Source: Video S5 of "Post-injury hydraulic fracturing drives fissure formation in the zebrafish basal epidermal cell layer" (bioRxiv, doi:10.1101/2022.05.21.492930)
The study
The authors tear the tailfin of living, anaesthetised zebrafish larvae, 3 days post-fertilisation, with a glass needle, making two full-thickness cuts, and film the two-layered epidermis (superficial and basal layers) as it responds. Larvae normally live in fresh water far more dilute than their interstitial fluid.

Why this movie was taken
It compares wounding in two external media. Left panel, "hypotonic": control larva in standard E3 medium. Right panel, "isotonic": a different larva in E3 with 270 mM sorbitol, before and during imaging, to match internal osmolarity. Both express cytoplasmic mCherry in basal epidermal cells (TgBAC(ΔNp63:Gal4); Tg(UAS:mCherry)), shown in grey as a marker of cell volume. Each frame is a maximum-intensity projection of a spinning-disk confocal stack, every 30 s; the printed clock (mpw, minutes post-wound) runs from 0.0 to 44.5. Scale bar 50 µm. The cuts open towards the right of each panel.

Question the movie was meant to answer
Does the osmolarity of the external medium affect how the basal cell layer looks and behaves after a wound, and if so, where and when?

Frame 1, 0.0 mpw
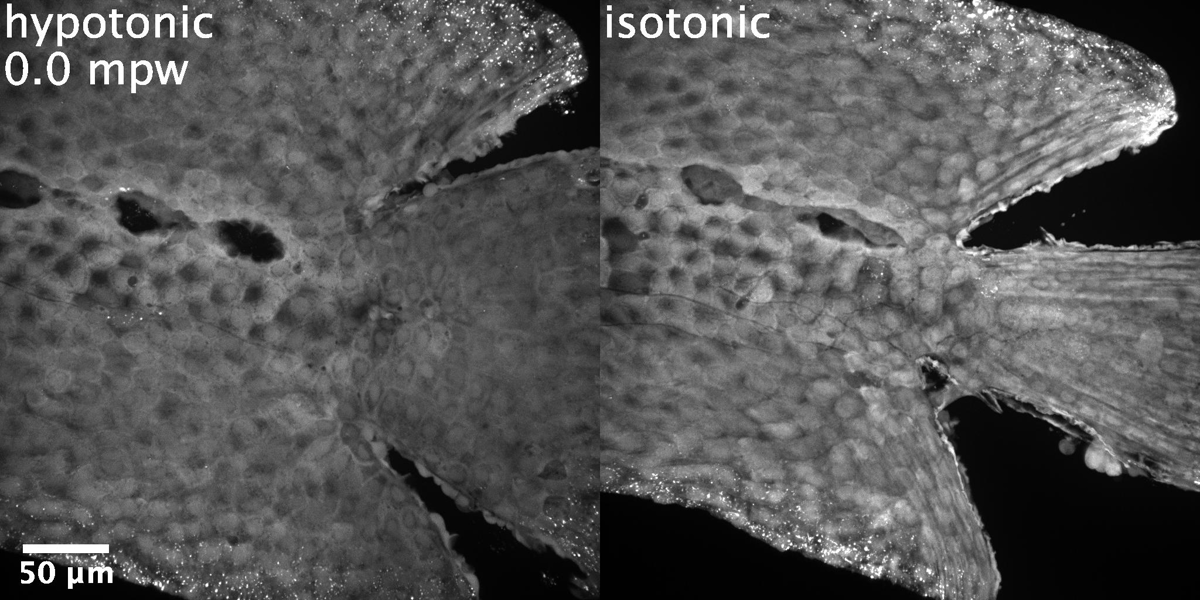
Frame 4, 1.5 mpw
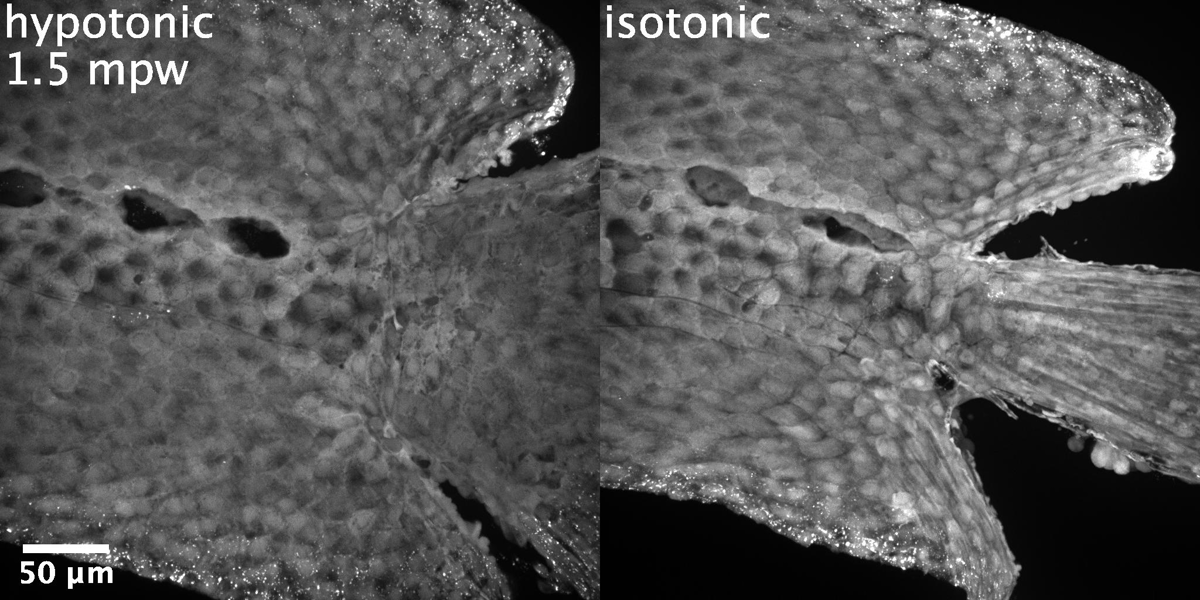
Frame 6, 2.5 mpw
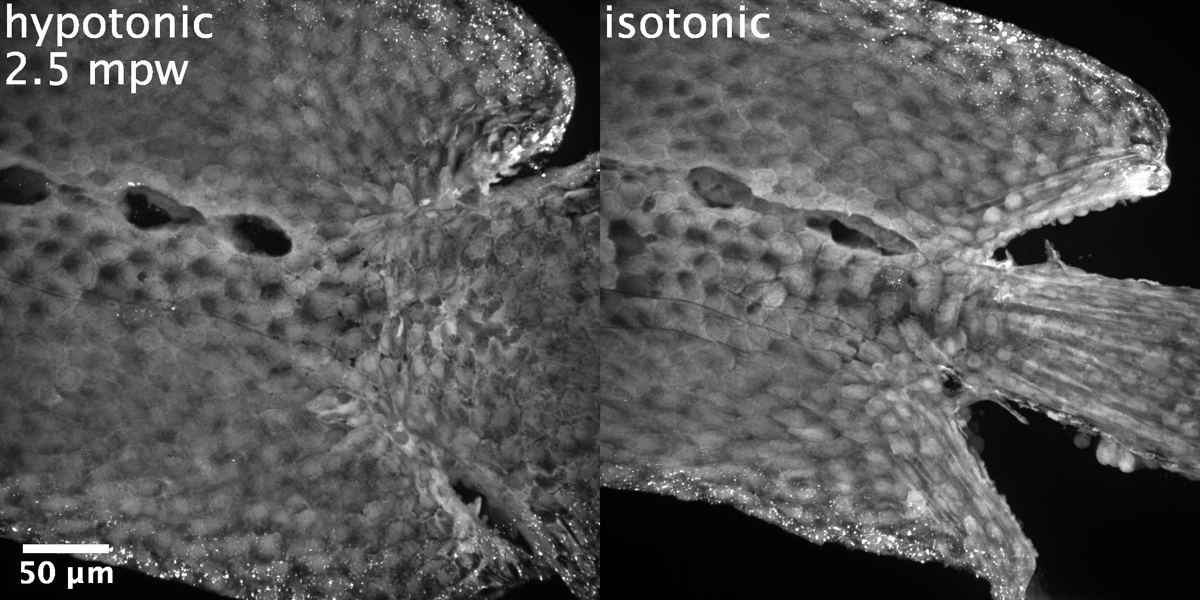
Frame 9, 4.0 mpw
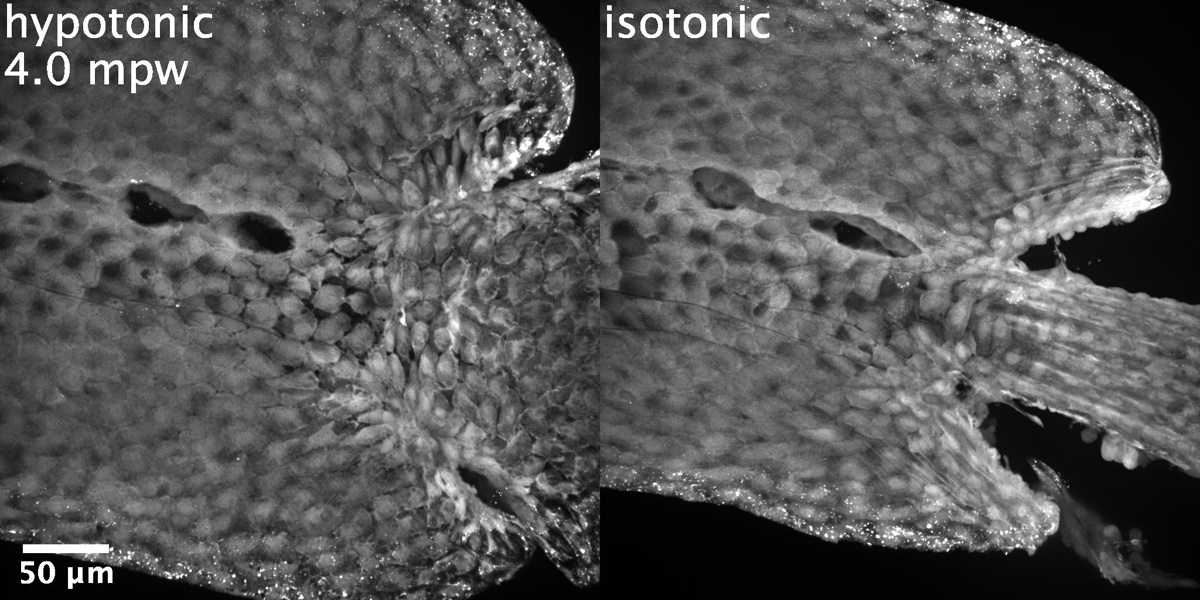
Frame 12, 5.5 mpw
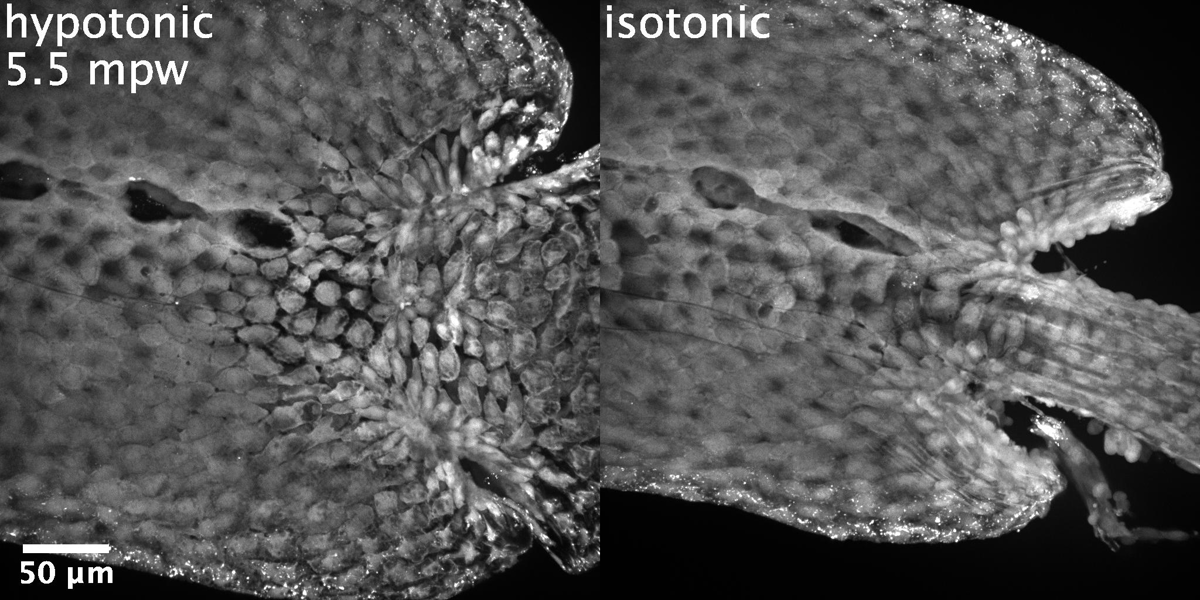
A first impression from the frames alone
Sorbitol does not silence the tongue: lengthwise streaks fade, cells become plump in transverse rows, then the streaks return. The tongue is streaked lengthwise at 0 mpw, but by about 6–15 mpw rounded or barred cells in transverse rows dominate. Streaks return by about 20–25 mpw. The timing resembles the opening and closing in E3, but without broad gaps. This may be a reversible contraction or shortening of basal cells that survives removal of the osmotic gradient, a hidden contractile half of the response (inference). Passive recoil and relaxation of the torn tongue, or its rotation in depth, could give the same look.

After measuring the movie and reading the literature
Torn fin tongue cycles width in isotonic medium
In one zebrafish larva wounded in osmotically matched medium, the tongue of fin between the cuts shortens for good, narrows and re-widens while its lengthwise streaks fade and return, and at three spots examined the borders between skin cells darken and lighten again as small gaps would.

What cannot be answered comes first: there is one sorbitol larva, no depth information and no sorbitol larva with myosin inhibited, so this movie cannot say whether the tongue's changes are active.

The appearance the first reader described is real. Lengthwise order in the tongue rises, falls by more than half by 12 minutes and recovers by about 28, while intact fin in the same panel shows no such cycle. Focus and bleaching are poor explanations.

The interpretation needs changing. Following the tissue separates two deformations. Length drops 18% by 12 minutes and never recovers. Width drops a quarter by 6 minutes, recovers by 18 and ends 16% wider. So what reverses is width, and a reversible shortening of cells along the tongue is not supported. Streaks fade as length is lost and return as the tongue re-widens. My first idea, that narrowing pleats the epidermis into streaks, was tested and not supported. That the streaks mark the collagen rods of the fin remains an inference, and tilt of the flap in depth remains possible.

With myosin inhibited in fresh-water medium the tongue still shortens by 8% against 11% in the control, more slowly (one larva each), which fits some passive recoil. A contractile response surviving in sorbitol is not new: the source paper says so and the group's earlier paper measured residual movement and actin polarisation.

One detail may go further. The paper reports an intact basal layer and 0 of 11 isotonic larvae scored as fissured. At three of three places that I picked by eye, borders between tongue cells darken to 0.30-0.36 of their neighbours at 13.5-18 minutes and then lighten. An unselected count weakens this: dark objects in the tongue rise from 0 to 13, and 6 remain at the end, few of them transverse, and the detector also responds to furrows and shading. Debris beside the mid-tongue places leaves damage open. Most isotonic wounds exclude dextran by 10 minutes and all 12 by 20 (Fig. 4D), so fluid in such gaps would have had to enter earlier. The paper's scoring runs forward from the wound and expects lasting, spreading fissures, so this would neither be scored nor contradict its main claim.

Deciding experiment: sorbitol larvae wounded in dextran, with z-stacks of the tongue and a damage dye, with and without a myosin inhibitor. Dextran-filled gaps between undamaged cells would support local opening without a gradient; no dextran, or dye-positive cells, would refute it.

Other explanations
1. Reversible cell-autonomous basal-cell contraction (the first reader's reading), about 10%. For: cells plump, later flatten. Against: length never recovers. Decisive test not available.
2. Tilt or roll of the tongue in depth, changing projected width and which epidermal sheet dominates the projection, about 20% as main cause. For: projected area falls to 0.69 and returns to 0.94. Against: length and width run on different clocks. Untested, no z data.
3. Purse-string contraction and basal migration at the cut edges: known, included in the main explanation.
4. Focus loss, bleaching, scaling or saturation: rejected as cause; remote fin has no such cycle and saturated pixels are about 0.1%.
5. For the dark borders: cell damage, overlap of two sheets, shadow or furrows. Open; bright granular debris lies beside the mid-tongue ones at frames 21-33, and the unselected count does not single out short-lived gaps.

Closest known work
Nearest: PMC7721437 (opened), same laceration and laboratory: tissue reorganises and contracts around the wound over 15-20 min; isosmotic sorbitol reduces but does not abolish cell movement and actin polarisation. Differs: the passages read give no tongue length, width or streak measurement, and about one cell diameter next to the wound was excluded from the actin analysis. Left as new: the separate time courses of permanent shortening and reversible width in one sorbitol larva, and possibly the dark borders. PMC11361710 (opened): edge contraction after transection; isotonic medium, sorbitol included, limits keratinocyte movement after burns; no tongue mechanics. PMC11409509 (abstract opening only): actinotrichia. Source preprint 10.1101/2022.05.21.492930 (opened).

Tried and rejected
Pleating as the cause of early streaks: dropped. Dark-gap area fraction: mixes gaps with furrows, rises to 0.32 and stays at 0.23, so it does not show closing. Unselected dark-object count: also unspecific, reported because it goes against a general opening and closing of gaps. Streak spacing: late autocorrelation peaks of -0.17 to 0.13, too weak to show that early and late streaks are the same structures. Myosin-inhibited tongue as a test of cell plumping: not usable, true fissures dominate its dark lines. Outline column x=1090 merged with neighbouring tissue. Cells were not segmented, because two epidermal sheets overlap.

